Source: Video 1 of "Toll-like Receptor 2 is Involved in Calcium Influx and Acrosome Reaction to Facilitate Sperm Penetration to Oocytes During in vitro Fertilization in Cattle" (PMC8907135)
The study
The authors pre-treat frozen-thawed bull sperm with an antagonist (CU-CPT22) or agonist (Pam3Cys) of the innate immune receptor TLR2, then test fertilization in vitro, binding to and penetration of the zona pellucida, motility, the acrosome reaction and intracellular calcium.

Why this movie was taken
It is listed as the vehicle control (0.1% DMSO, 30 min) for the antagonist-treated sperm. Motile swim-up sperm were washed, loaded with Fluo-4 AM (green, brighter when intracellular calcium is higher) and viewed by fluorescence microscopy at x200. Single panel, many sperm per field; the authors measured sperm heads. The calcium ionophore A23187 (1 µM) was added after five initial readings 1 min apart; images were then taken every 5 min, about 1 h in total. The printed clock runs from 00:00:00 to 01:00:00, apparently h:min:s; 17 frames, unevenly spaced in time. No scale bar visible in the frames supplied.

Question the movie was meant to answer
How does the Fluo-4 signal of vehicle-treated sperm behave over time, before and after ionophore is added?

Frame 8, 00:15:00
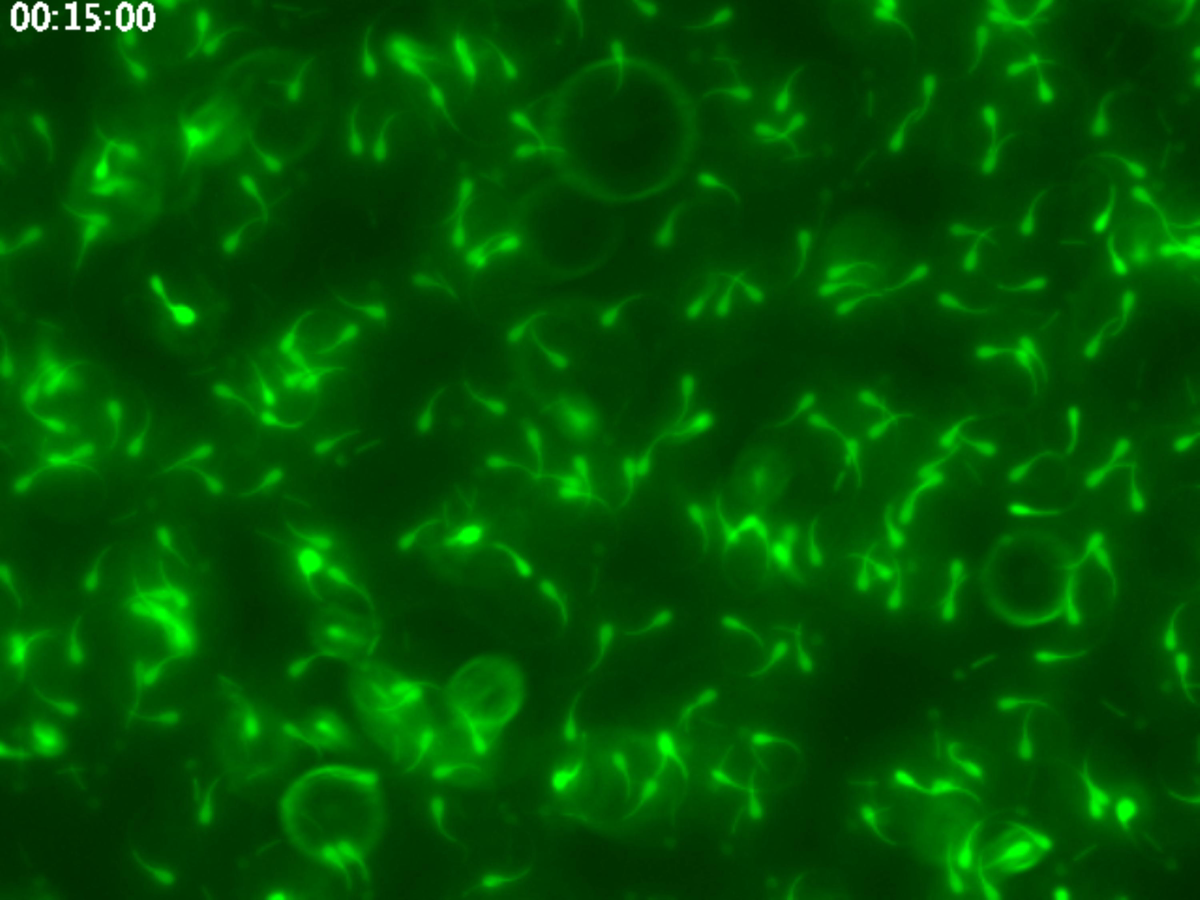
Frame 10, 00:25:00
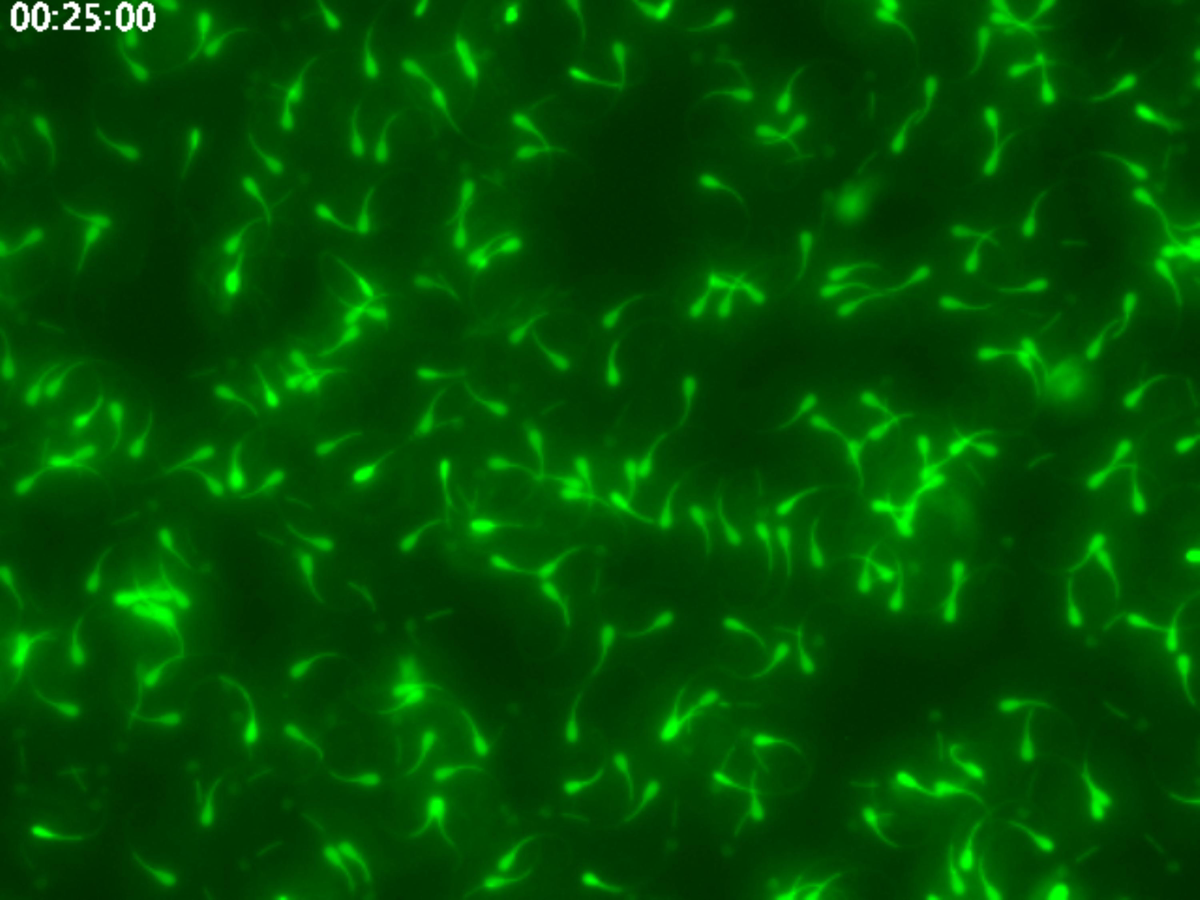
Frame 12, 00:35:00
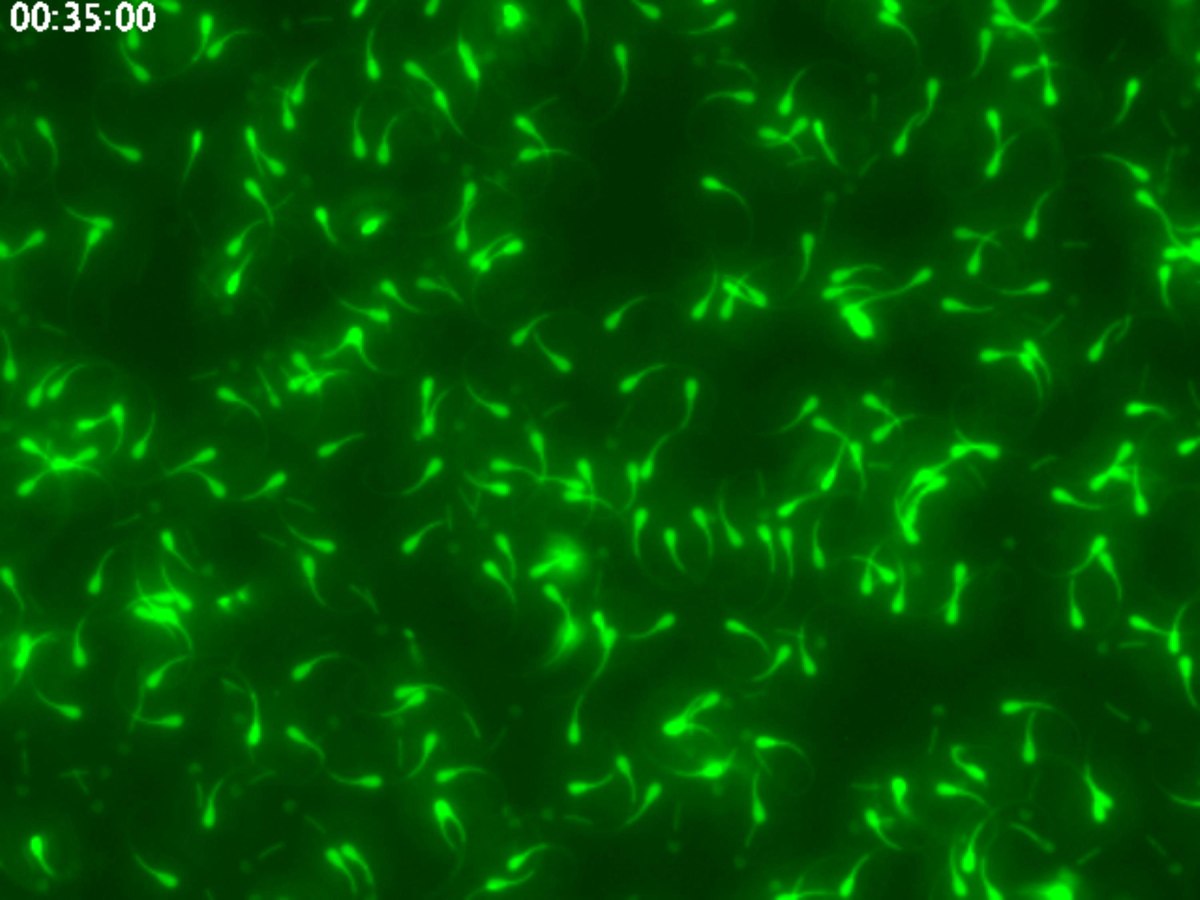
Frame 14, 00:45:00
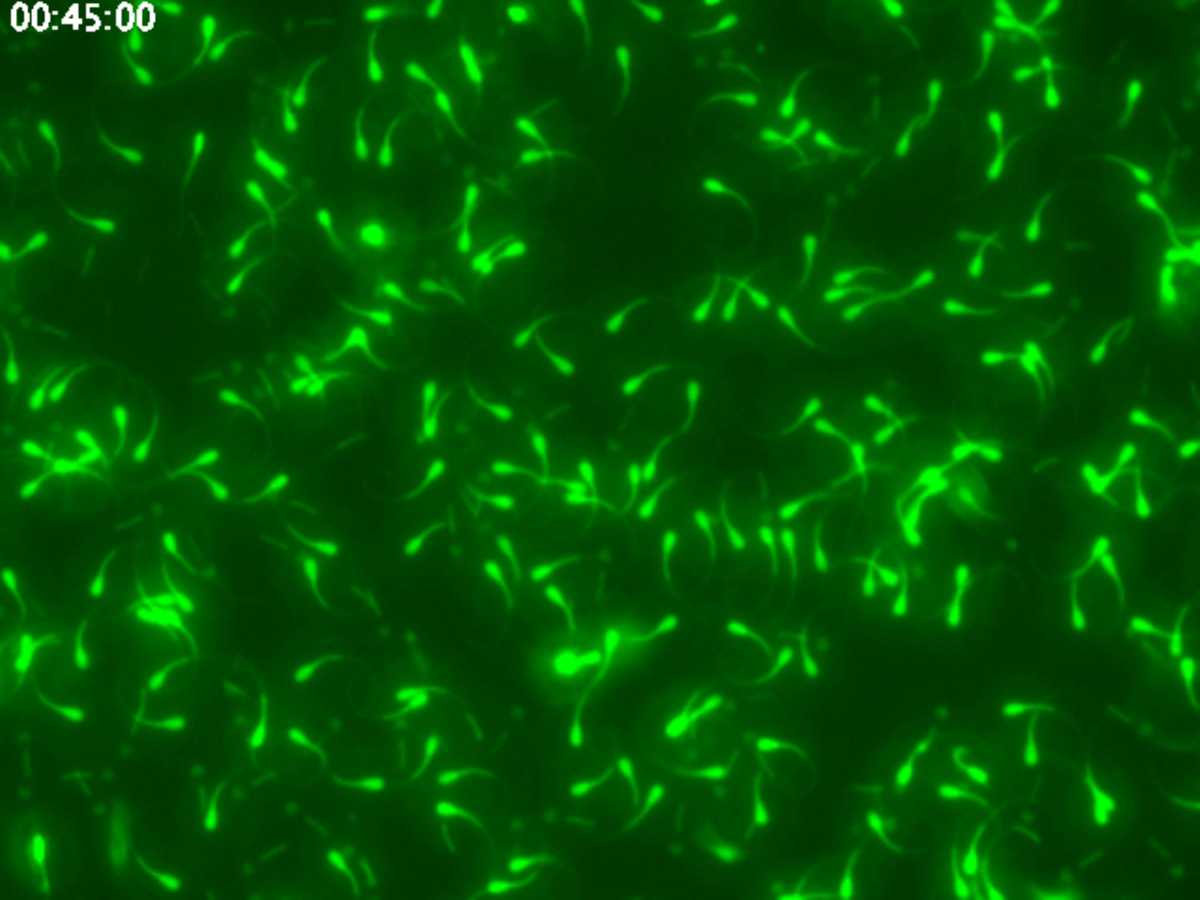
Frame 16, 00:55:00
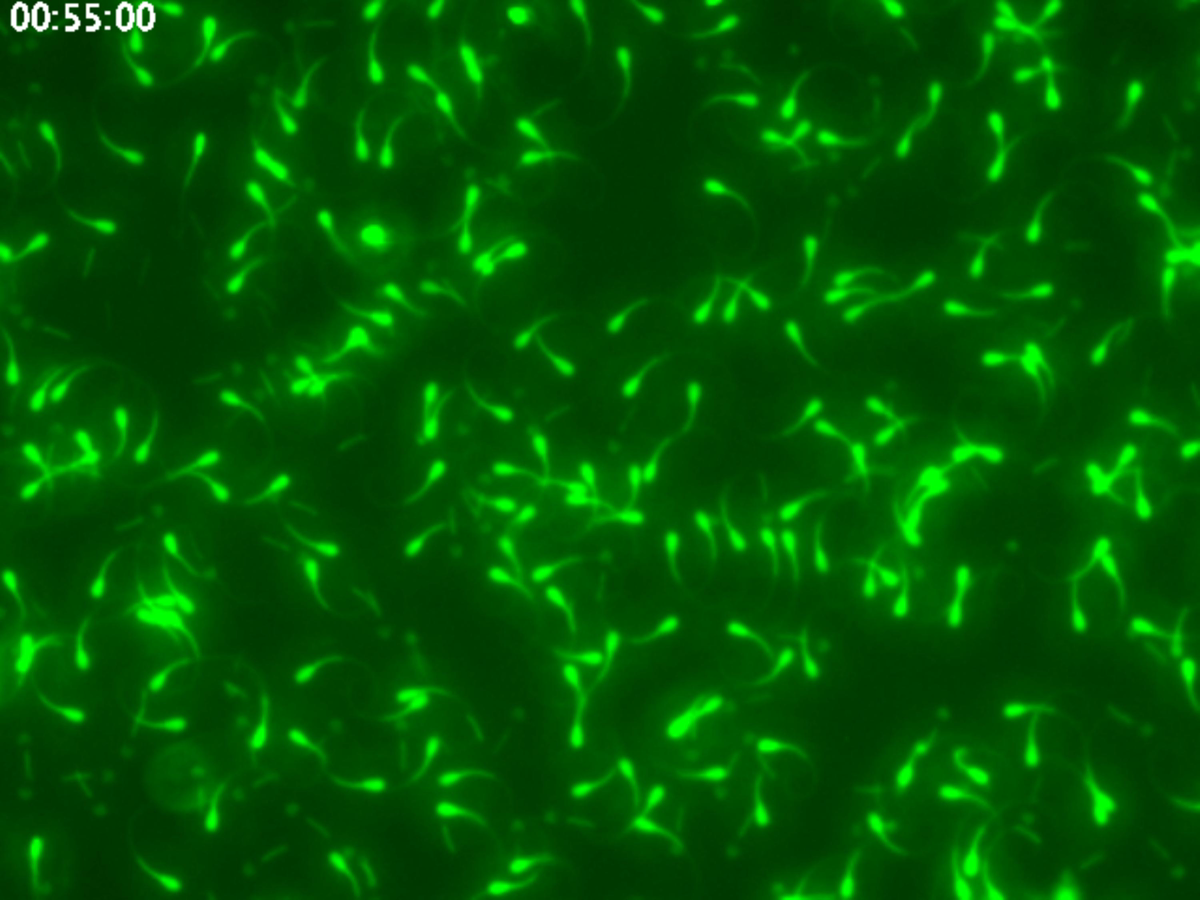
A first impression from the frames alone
Calcium-loaded sperm lose their head signal one at a time and leave a faint midpiece rod, beside bright partners. Seen: from 10 min onward, single settled cells drop from a bright head and midpiece to a faint rod along the same line, often within one 5-min gap, while close or crossed partners stay bright or brighten. Known: A23187 should load all membranes alike, and bleaching would dim neighbours too. Inference: each cell has its own time to membrane failure and dye escape under calcium overload. A head mean over the population would mix this death process with the calcium response, and a treatment could change either one. Acrosomal exocytosis is possible but not shown.

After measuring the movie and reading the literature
Single sperm lose head dye, even without ionophore
In this movie 10 of 356 tracked bull sperm heads abruptly went dark after ionophore, leaving a faint midpiece rod beside bright neighbours, and similar-looking rod-leaving events also occur before any ionophore is added, so calcium overload by the drug is not needed to explain them.

What is missing comes first. The movie has no viability dye, no calcium-insensitive dye and no ionophore-free hour. The only ionophore-free stretch is the first four minutes, and it speaks against the first reader's cause.

The observation itself holds. Of 356 settled heads tracked after ionophore, 10 went dark in place and stayed dark, with about 2 more likely cases. Nine of the ten fell to 2-13% of their earlier signal, at readings scattered over the hour. Of 85 neighbour observations none halved and 3 dipped below 0.9, so bleaching and focus are not the reason. The remaining rod is plain in most crops, but the measured axis matched the old midpiece closely in only 7 of 10, and random places can give similar ridges up to 19% of the time.

The other movies show 5 of 273, 1 of 81 and 1 of 211. No treatment difference can be claimed.

Before ionophore, dim settled heads also change one at a time: a rod appears, sometimes with a one-reading flash of the whole head, and the head then fades to a faint disc. The rule flags 53 such cells in the four movies. Run backwards in time it flags 21, and in the main movie 12 against 17, so the count there is not secure. But 43 of the 53 then fail to respond to ionophore, against 160 of 413 quiet heads. The difference holds in the main movie and Videos 3 and 4, and not in Video 2, where most quiet heads also fail to respond.

The simplest reading is that single thawed sperm lose membrane integrity: calcium enters, cytosolic dye leaves, and midpiece dye stays. That is inferred. Ionophore overload is not needed, and I rate it about 20% as the specific cause of the late losses. Thaw damage and light are equally open. The events before and after may also differ, since a head disc usually stays before and seldom after. A live acrosome reaction fits poorly: the paper reports 38% live reacted sperm at 60 min, against 10 of 356 heads lost here.

The paper's Figure 7 shows no collapsing trace, and its text calls individual signals stable. Figure 6 shows membrane damage in bulk, rising in the ethanol control plot and hardly in the DMSO one. The nearest opened paper shows single-cell signal loss after A23187 with an acrosomal sensor in mouse sperm; another found no membrane damage in bull sperm after brief ionophore. What remains new is modest: the single-cell sequence in bull Fluo-4 recordings, and a caution that some cells fail during the baseline itself.

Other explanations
1. Acrosomal exocytosis in a living cell: about 10%. For: 38% live reacted cells at 60 min. Against: 10 of 356 heads go dark, the whole head darkens, and similar events precede ionophore. Exocytosis followed by death is compatible with the best explanation. 2. Calcium returning to baseline in a living cell: about 5%. Against: no recovery, and pre-ionophore event cells mostly do not respond later. 3. Cell swap, detachment or passing cell: about 10% for the set after ionophore. For: 3 of 13 main and 3 of 4 Video 4 candidates were this; rod axis is poor in 3 of 10. Against: stationary beforehand, rods in the crops. 4. Ionophore calcium overload as the cause of membrane failure (first reader's inference): about 20%. Against: similar events without ionophore; no early-brightness effect. For: mildly high brightness rank before loss. 5. Light damage: about 20-25%, untestable because every cell was illuminated at each reading. 6. Bleaching or defocus: under 2%; 0 of 85 neighbour observations fell below half.

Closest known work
NEAREST: PMC9046242 (opened, passages): mouse sperm, A23187 gives single-cell calcium rise followed in a subset by abrupt loss of an acrosomal sensor. Same: asynchronous rise then loss. Differs: protein sensor in the acrosome, exocytosis within 8 min. PMC11560130 (opened, passages): Fluo-4 and FM4-64 in single mouse sperm, Sytox Blue separates dead cells, and it leaves open whether sperm die during or after exocytosis. PMC12937956 (opened, passages): ionomycin overload lowers human sperm viability, in bulk. PMC7216178 (opened, passages): thawed bull sperm, 10 µM A23187 for 30 min did not disturb membrane integrity. PMC10102357 (opened, passages): single human sperm, variable Fluo-3 kinetics. Source PMC8907135: propidium-positive fractions at the endpoint. Left as new: only the single-cell sequence in bull sperm (flash or bright head, then head loss with a remaining rod), including before ionophore.

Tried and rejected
Bleaching, drift, focus. Treatment difference. Early brightness as predictor. Ionophore as necessary cause: weakened by the pre-ionophore events. A first pre-ionophore screen (26 of 228 faint objects in the main movie falling below half) mixed moving cells, swept debris and real events and was replaced by the rod rule. I do not compare rates before and after: detectors and denominators differ. Blinking of one head in Video 4 (526,747): frame 13 appears out of order; drift in x runs 5.8, 3.4, 4.8, 3.8, 1.0 over frames 11-12-13-14-15-16 as 6.9 falls to 1.0, image match to frame 15 is 0.94 against 0.86 to frame 12, and vanishing settled heads fall from 14 to 0 in frame 14 when frame 13 is moved after 15, while frames 13 and 16 then show 6 and 7. A likely assembly error in Video 4, not in the main movie.

